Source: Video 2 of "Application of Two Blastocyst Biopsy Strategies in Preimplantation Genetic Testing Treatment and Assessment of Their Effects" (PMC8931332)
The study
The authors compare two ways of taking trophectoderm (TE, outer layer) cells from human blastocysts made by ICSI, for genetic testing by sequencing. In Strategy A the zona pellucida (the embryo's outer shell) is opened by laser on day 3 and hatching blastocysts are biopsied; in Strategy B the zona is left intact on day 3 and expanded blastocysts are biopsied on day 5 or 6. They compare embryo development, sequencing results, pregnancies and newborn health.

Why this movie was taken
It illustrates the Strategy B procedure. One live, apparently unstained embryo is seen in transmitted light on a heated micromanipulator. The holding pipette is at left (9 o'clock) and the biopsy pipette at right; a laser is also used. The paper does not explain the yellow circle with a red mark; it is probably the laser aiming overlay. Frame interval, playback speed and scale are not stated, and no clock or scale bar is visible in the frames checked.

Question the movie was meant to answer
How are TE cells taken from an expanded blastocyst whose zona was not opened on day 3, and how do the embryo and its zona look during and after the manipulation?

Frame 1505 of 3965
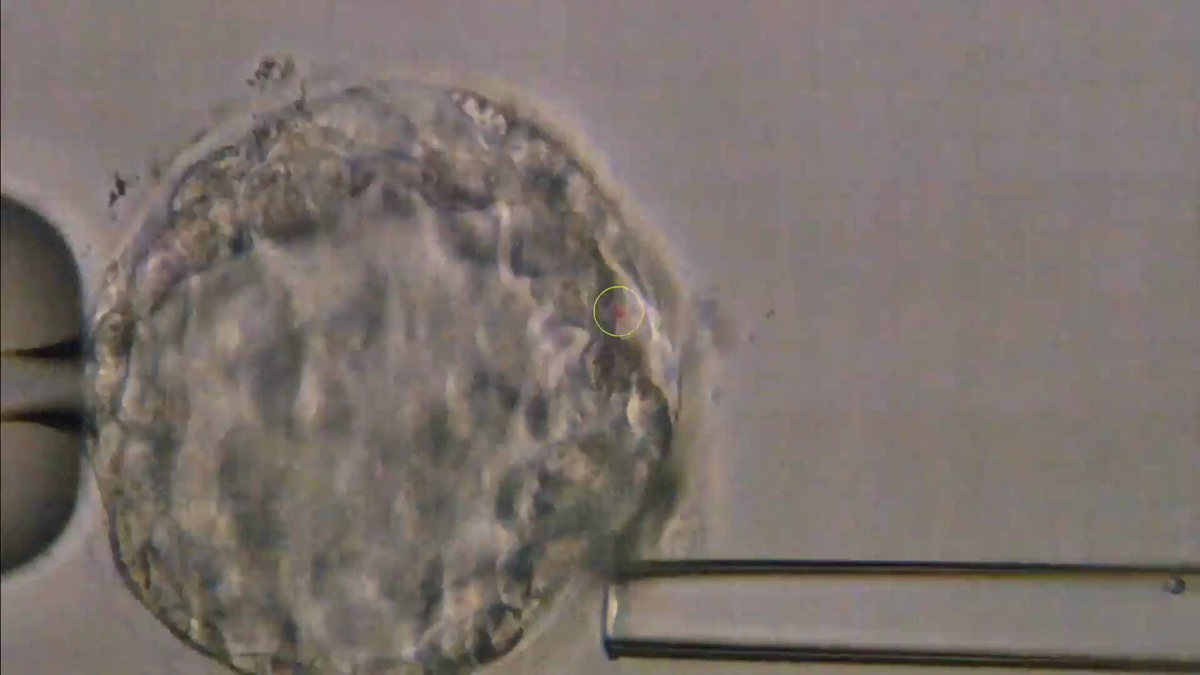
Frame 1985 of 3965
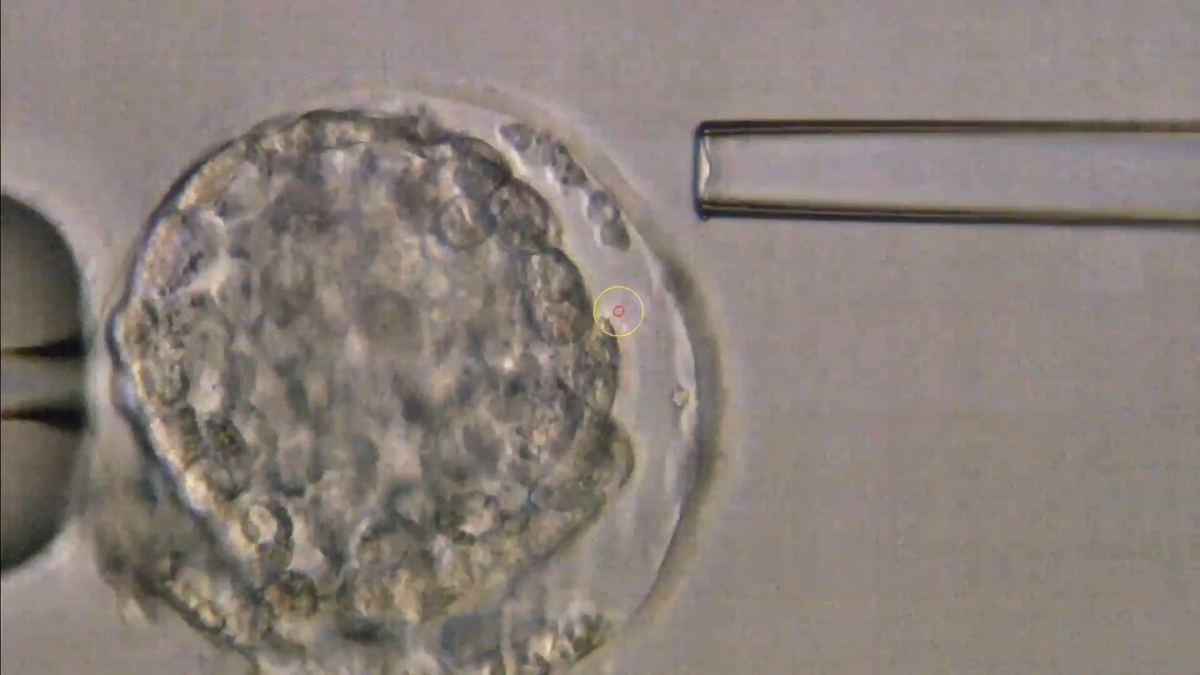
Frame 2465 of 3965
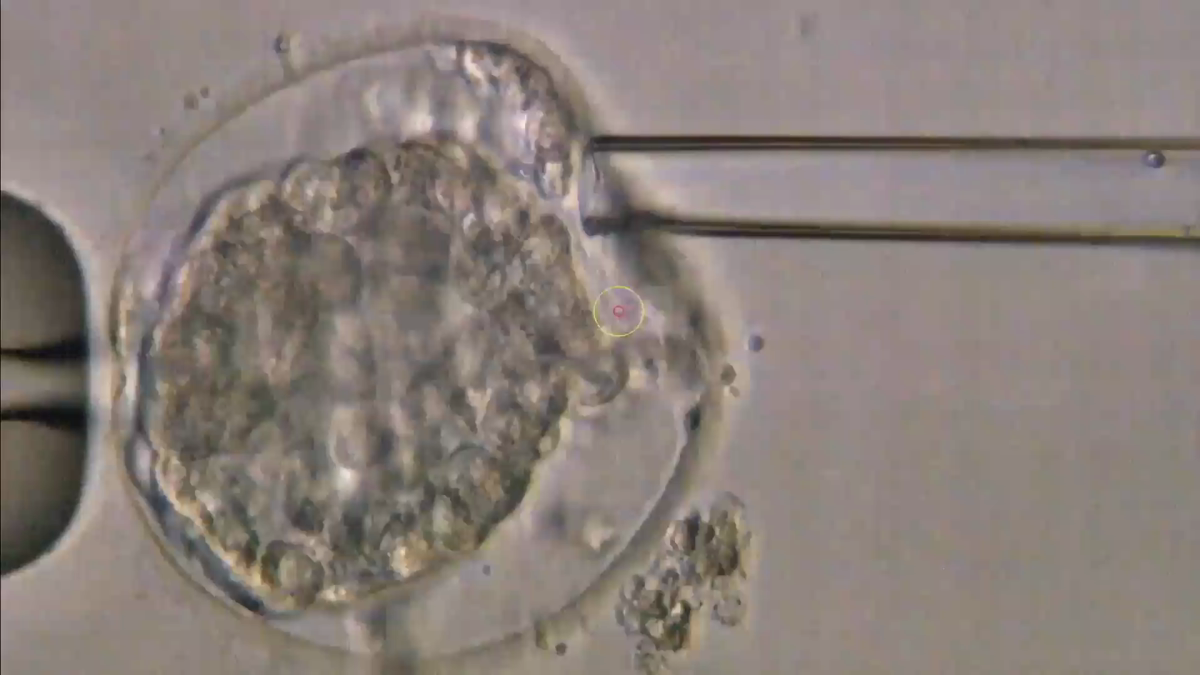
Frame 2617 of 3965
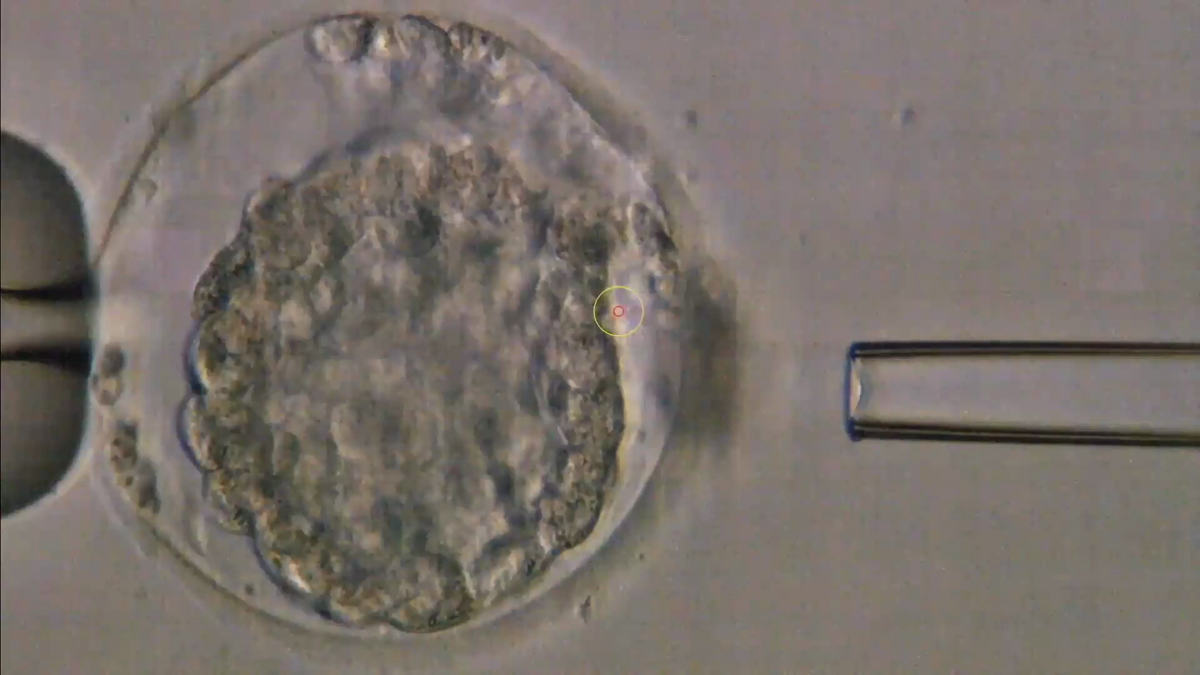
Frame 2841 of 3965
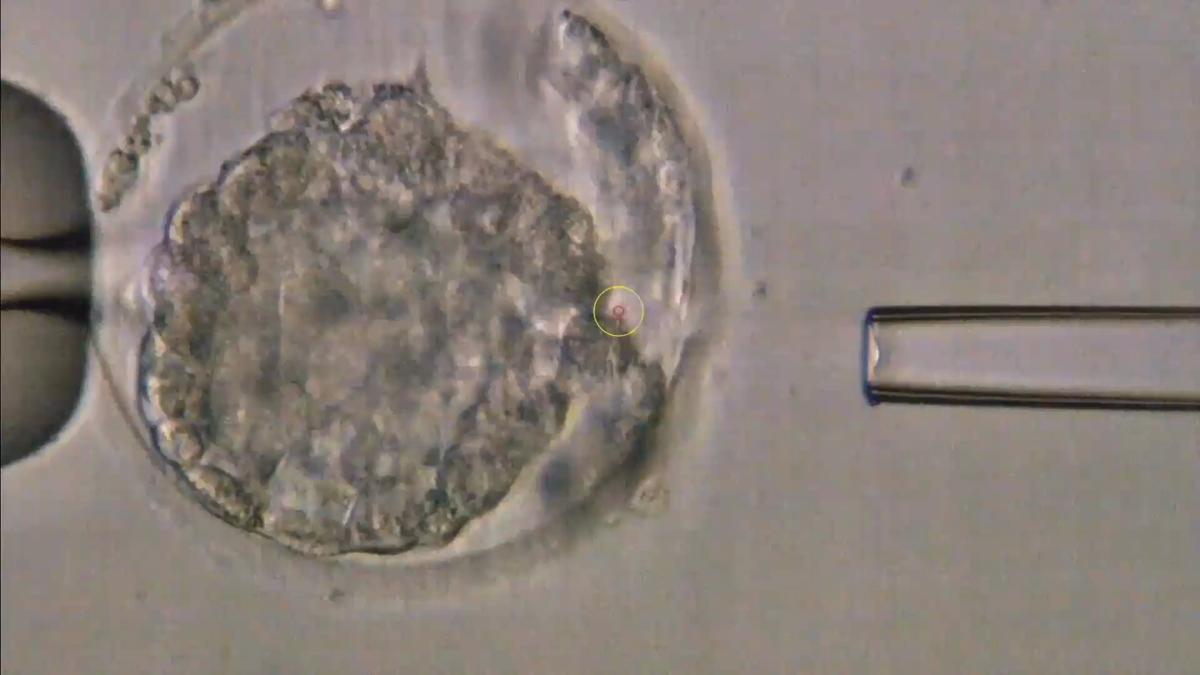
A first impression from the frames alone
A layer of granular cells separates from the trophectoderm (TE) and stays on the zona, far from the laser site. Seen: in the close-ups at 1218-1505, a smooth line appears inside the rim by the holding pipette, and granular cell-like bodies lie between that line and the zona. This adds to the earlier note that the TE there still lay flush. After collapse (2534-3201), a row of granular, touching bodies stays on the zona while the TE moves away, and it turns with the shell. Inference: part of what looks like flat TE in the expanded blastocyst may be a separate population, either cells excluded earlier or a strip of TE that delaminated. The turning means I cannot prove the early layer and the later row are the same cells. Such cells could be aspirated by mistake and might differ genetically from the embryo.

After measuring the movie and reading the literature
Stray cell fragments stay on embryo shell
In one filmed human embryo, small round bodies stay stuck to the inside of the shell after the embryo shrinks away; they are most likely the well-known leftover cells or fragments that embryos shed, but the film cannot show where they came from.

The origin of these bodies could not be tested: no body could be followed back to the expanded embryo, and there is no stain. What follows concerns one embryo.

A human blastocyst that fills its shell presses anything lying between itself and the shell into a thin film. This movie shows what was left there once the embryo was made to shrink.

The late half of the first reader's observation is right. From frame 2535 a row of about six to nine small, round, granular bodies lies on the inner zona, across a clear gap from the trophectoderm. Texture there is above neighbouring bare zona (24-31 against roughly 3-15), although another structure scores as high. By eye the bodies are about half as wide as a rim trophectoderm cell. In the same frame a second, larger patch sits elsewhere on the zona; earlier sightings may be these sites seen again. When the embryo was turned about 45 degrees between 2682 and 2752 the row turned with the shell, but the embryo turned about equally, so only the lasting gap separates them.

The early half does not hold. The smooth inner line by the holding pipette is already there at frame 160, and the granular band outside it runs into the neighbouring trophectoderm. It is best read as the inner edge of the trophectoderm. The band does thicken by about 30%, mostly near frame 950, and identity across that step is not proven. Nor can the row be called far from the laser: the embryo was turned about five times, partly out of plane, and bodies also sit next to the final biopsy hole.

The likeliest origin is cells or fragments shed earlier and hidden by expansion (about 65%). Trophectoderm blebs or pieces torn off by pressing remain a serious rival (about 28%), since bodies are also seen where the trophectoderm first withdrew. A living delaminated strip is unlikely.

The paper describes pressing until the trophectoderm separates from the zona, and its Figure 2D-F shows similar bodies without comment. Video 1 is not a fair test.

The general phenomenon is known. Human debris left in the zona has been sequenced and often differs from the embryo, cells excluded at compaction have been genotyped, and fragments hidden in expanded bovine blastocysts were found in over 42% after zona removal. What is left is the setting, exposure during biopsy beside the opening; no aspiration of such bodies is seen.

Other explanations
1) TE blebs or small TE pieces torn off by pressing and laser use, about 28%. For: detachment is forced by pressing (Methods); bodies lie on the arc where TE first withdrew; a spike-like process at 2752 looks like a tether. Against: small round shapes; TE outline looks unbroken in the planes shown. Not excluded; a mixture is possible.
2) A delaminated living strip of TE or second cell layer, about 3%. For: touching bodies in a row; the early band thickens about 30%. Against: an inner edge is present from frame 160; bodies are about half the width of rim TE cells.
3) Cumulus or debris outside the zona, about 2%. For: an external granular cluster exists (2318-2465). Against: the row lies inside the thin zona line at 2752.
4) Refocused or thickened TE edge: my account of the early inner line only (about 85%), not of the late row.

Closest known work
NEAREST: PMC10310642 (opened passages): human arrested cells/debris left in the zona, 21 pairs sequenced against TE biopsies; 85.7% of debris abnormal. Same: bodies left on the zona and the genetic concern. Differs: seen at hatching and sequenced, not after forced collapse.
PMC7539487 (opened passages): human debris in the zona after hatching, 7 of 11 pairs discordant, warned of as a source of false results.
PMC8356461 (opened passages): such debris tested for single-gene diagnosis.
PMC7813684 (opened passages): bovine; fragments hidden in expanded blastocysts, over 42% after zona removal; more than 37% of extruded cells TUNEL negative. Differs: species, method.
PMC5575028 (opened passages): cells excluded at compaction persist to the blastocyst; 11 cells from 7 blastocysts. Differs: on the embryo surface, not the zona.
PMC8967278 (abstract only): biopsy without prior zona opening.
LEFT AS NEW: only the setting, that is, one live example exposed by forced collapse during biopsy; no new biology.

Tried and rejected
Back-tracking the row: frames leave the focal plane at 1856-1877 and 2402-2535, and only every 7th frame is decoded, so full-rate tracking was not possible. Frame-difference screening showed jumps throughout, so it could not locate cuts. Circle fits varied (radius 282-302 px); correlation matches at 2612, 2703, 2934 and the patch at 2710 and 2738 were inconsistent and not relied on. One background SD (24.3), as large as the row's own, probably included the TE and was discarded in favour of the polar comparison. Placing the first laser hole by the external cumulus cluster failed because the cluster is out of view at 1548-1849.

